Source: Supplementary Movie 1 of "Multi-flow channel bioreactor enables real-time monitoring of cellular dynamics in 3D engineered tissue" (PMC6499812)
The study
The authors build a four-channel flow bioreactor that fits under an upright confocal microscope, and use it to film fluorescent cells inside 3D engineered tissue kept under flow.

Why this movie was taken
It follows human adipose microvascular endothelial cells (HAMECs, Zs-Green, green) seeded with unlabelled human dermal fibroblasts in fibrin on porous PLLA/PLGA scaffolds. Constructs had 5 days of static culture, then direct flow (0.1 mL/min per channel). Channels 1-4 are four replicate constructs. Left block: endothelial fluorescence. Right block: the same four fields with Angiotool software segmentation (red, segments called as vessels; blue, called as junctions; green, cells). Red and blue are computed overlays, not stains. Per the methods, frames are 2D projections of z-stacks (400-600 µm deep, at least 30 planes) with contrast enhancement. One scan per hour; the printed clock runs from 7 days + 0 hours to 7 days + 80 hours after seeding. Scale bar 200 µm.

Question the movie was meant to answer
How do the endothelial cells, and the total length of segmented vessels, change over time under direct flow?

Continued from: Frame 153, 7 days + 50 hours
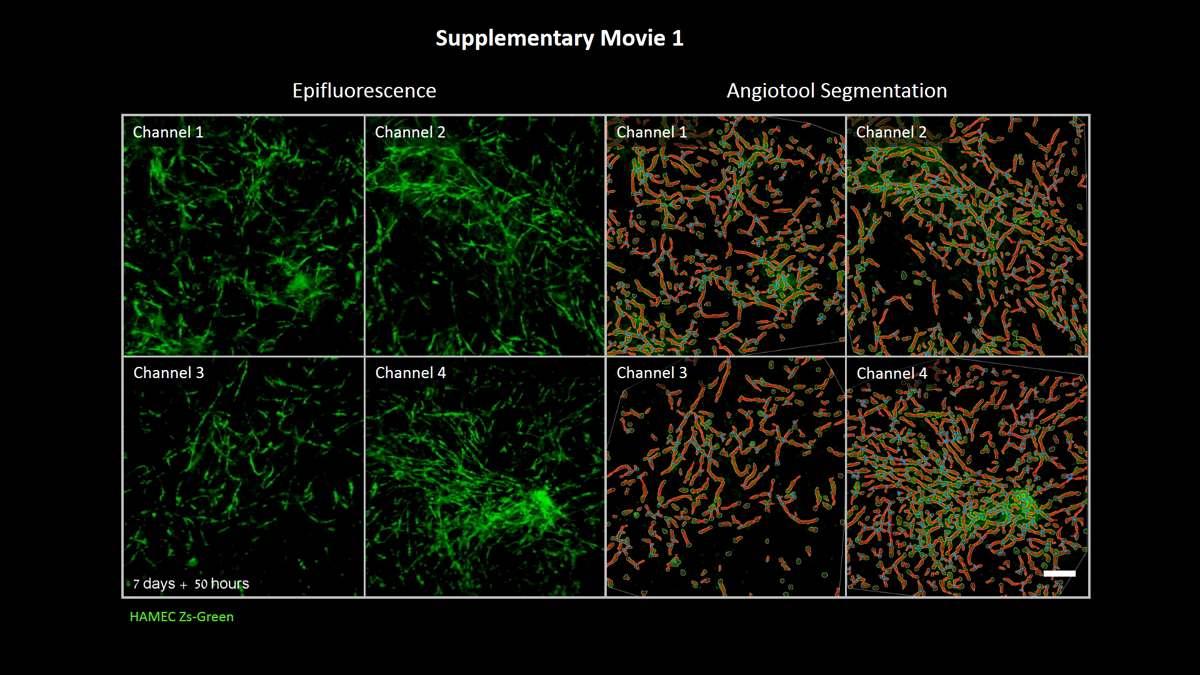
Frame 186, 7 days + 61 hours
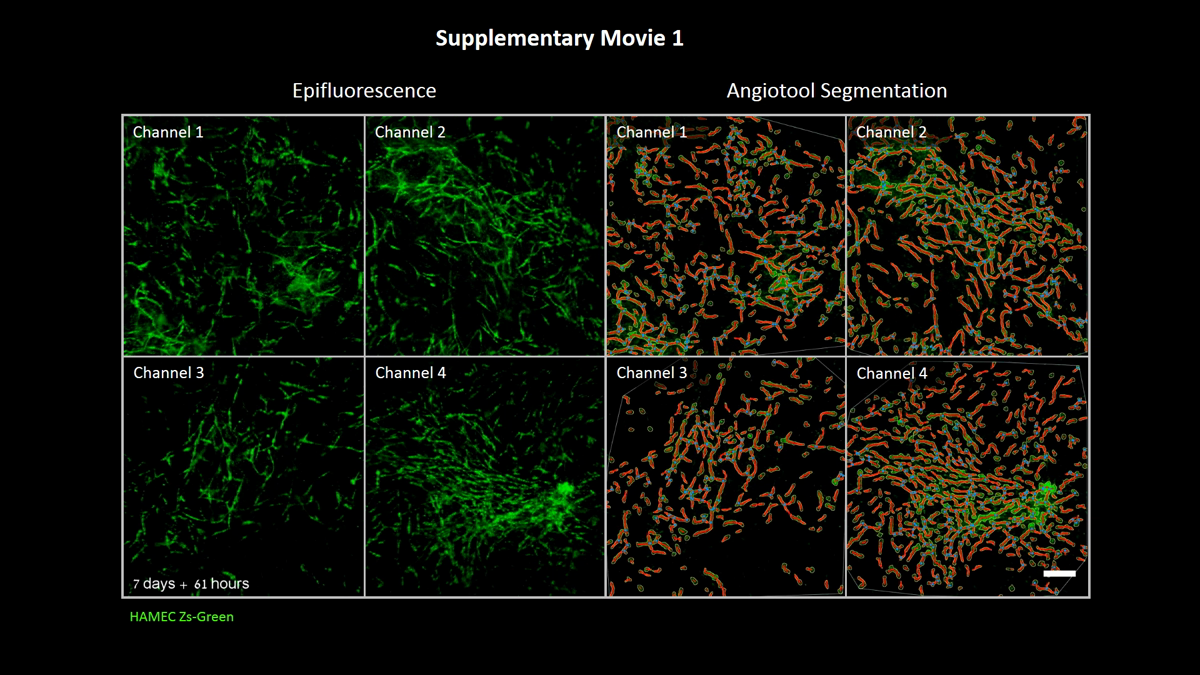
Endothelial cells are drawing into longer, more aligned arrays, with the clearest change in channel 4. Its bright node advances steadily toward the right edge, by about 140 µm in eleven hours, and becomes smaller, while the fan behind it lengthens and lies more parallel to that direction. Most fan cells move only 30-50 µm and those below hardly at all, so movement of the whole construct cannot carry the node. It either migrates as a group or is pulled along locally by endothelial and fibroblast traction. Strands on the upper left grow fainter and shorter, so the fan is reorganising more than expanding.

In channel 3, spindles in the centre form a loose mesh with a long, kinked central strand, while the lower right stays nearly empty. Overlap in depth may inflate those links, and the mesh is no more connected than the chains seen before 31 hours. Channel 2's upper-left cords frame a darker opening, and cells in the sparse region elongate with a shared slant. One slender strand reaches up from the lower margin toward the upper spindles, the closest approach to a crossing so far. Channel 1 keeps its lower hub. Segmented length alone would miss much of this reorganisation.

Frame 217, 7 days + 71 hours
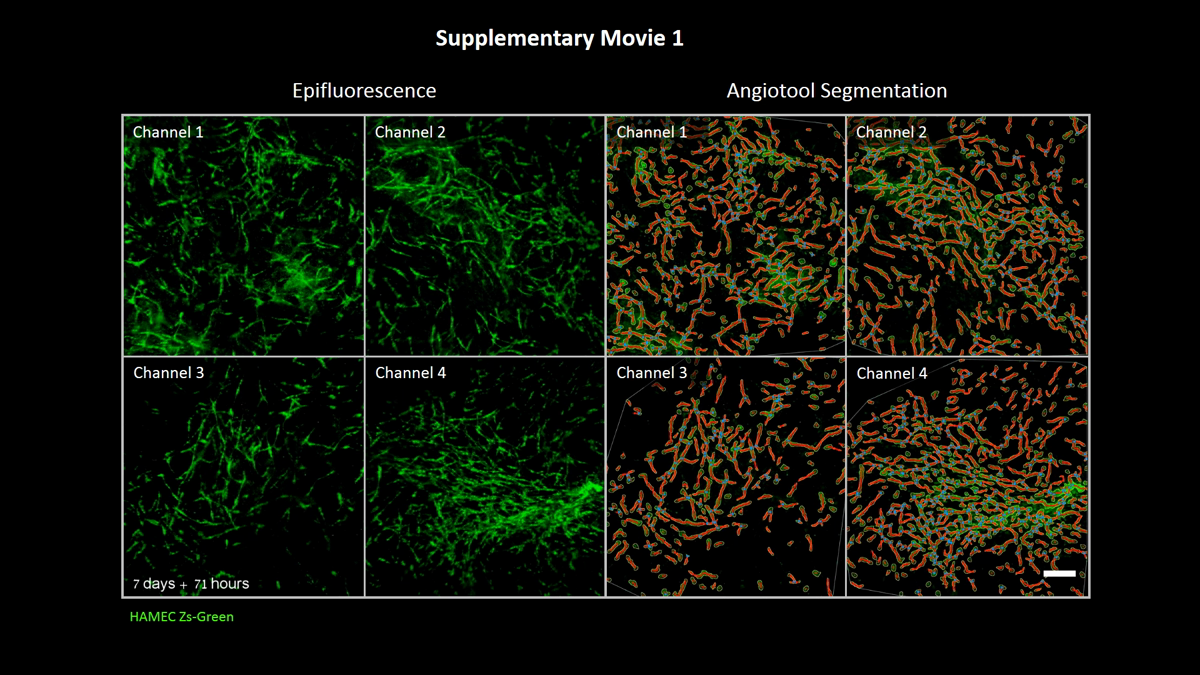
Endothelial cells in channel 4 keep converging on one end of the array. The dense node travels steadily toward the right edge, by about 160 µm in ten hours, and ends against it as a flatter clump, while the fan trailing behind it stays dense and aligned. Its pace, about 16 µm per hour, is close to the 17 µm per hour averaged by endothelial sprouts in similar constructs (PMC4673462), so collective migration is plausible; local traction on the gel remains possible. Fan cells and those below move far less, which argues against drift of the construct. Cells crossing the edge would lower segmented length without being lost.

In channel 3, the central mesh becomes better connected: its largest joined piece in the segmentation is nearly twice as long at 71 hours as at 61, although the central strand partly gives way to slanted spindles. In channel 2, a slender strand more than 400 µm long joins the lower margin to the upper spindles at 63-65 hours, then breaks by 67, so cells can span the sparse region but the link is not durable. Strands from its two sides also approach end to end near the top. Its upper cords still curve around a small opening, and channel 1 keeps its lower hub.

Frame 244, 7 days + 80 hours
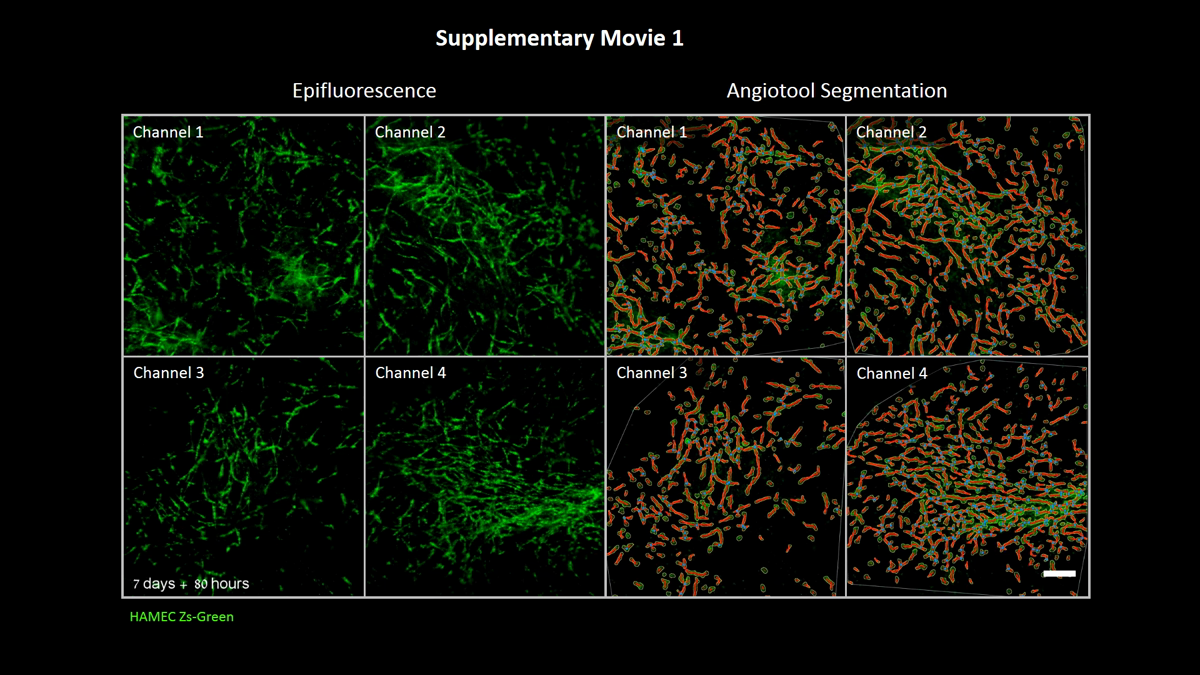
Endothelial cells end the recording still as aligned, living-looking arrays rather than one continuous network. In channel 4, the dense clump keeps advancing at its earlier pace and crosses the right edge at about 74-76 hours, leaving long parallel strands that run into that edge and meet in a smaller bright tip. The core has therefore most likely left the field rather than dispersed along the fan.

In channel 2, the opening in the upper cords stays clearly framed and darkens inside. At roughly 275 by 160 µm it is far too wide to assume it is a lumen; a scaffold pore or a persistent gap between cords is more likely. Slanted cells now occupy much of the formerly sparse region, and strands from its two sides nearly meet in the upper part, but no continuous cord crosses it. Channel 3 keeps a loose central group of spindles, now broken into smaller pieces than its 71-hour mesh.

Channel 1 is well filled at 78 hours and thinner at 80, again too fast for regression. Over 80 hours, the cells elongate, spread and realign, but segmented length alone does not establish sustained vessel growth.

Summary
Endothelial cells in fibrin elongate, migrate and adhere to one another to form cords. Unlabelled fibroblasts probably support them with growth factors, matrix and traction. At 0 hours the four constructs already differ: branching cords in channel 1, cords around a sparse region in channel 2, separate spindles in channel 3 and a dense mass in channel 4. Through about 16-21 hours, cells lengthen and become more visible in channels 2-4. At 31 hours channels 2-4 lose more than half their fluorescence within one scan, without sideways movement. Channel 2 recovers by 39 hours, but channels 3 and 4 recover only partly and their margins stay depleted. From 39 to 50 hours, cells populate channel 2's sparse region, while channel 4's mass gathers into a node with a converging fan. That node crosses the field edge at about 74-76 hours, leaving parallel strands. Channel 3's central mesh is best joined at 66-71 hours, then fragments. Beneath channel 1's hourly flicker, cords gradually give way to separate spindles, although its lower hub persists.

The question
The movie answers this partly. Endothelial cells persist for 80 hours and reorganise, becoming more aligned in channel 4, more dispersed in channels 1 and 2, and remaining loosely connected in channel 3. The movie prints no length values. Traced along the overlay, segmented length rises about 40% in channel 2 by 18-21 hours, drops at 31, and is back at that level from 39 hours to the end. Channel 3 rises by nearly half and channel 4 by a quarter by 16 hours; after the drop, channel 3 ends near its starting length and channel 4 slightly below it. Channel 1 fluctuates without a clear trend. No sustained rise is shared by all constructs, and Angiotool counts isolated cells, so length need not mean connected vessels. This movie has no control. In the companion movie, bypass-flow constructs escape the 31-hour drop, yet one also ends as aligned spindles, so that change is not unique to direct flow. No lumen or perfusion is visible.

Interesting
1. Channel 1's cords break into spindles while segmented length stays similar (0, 50 and 80 hours). Weak junctions or poor mural support could let cells disperse. Confidence is moderate, because focus varies. Depth-registered imaging with VE-cadherin, mural-cell and death markers would test this.

2. Channel 4's node moves toward one edge at about 13-16 µm per hour (40-75 hours), while most fan cells move far less and cells below hardly move. Construct drift therefore cannot explain it. The pace is close to that of endothelial sprouts in similar constructs, where clusters also diminish as cells sprout from them (PMC4673462). Collective migration and local traction both remain possible. Beads in the gel would separate them; labelled fibroblasts and myosin inhibition would test traction, and reversing the flow would test directional guidance.

3. Channel 2's sparse region fills (50-80 hours), but the one slender strand that spans it, at 63-65 hours, soon breaks. Invasion, contact and stable joining may be separate steps. Confidence is moderate, since overlap in projection could mimic contact and cells could enter from other depths. Single-cell 3D tracking, a division marker and scaffold imaging would identify their source and any barrier.

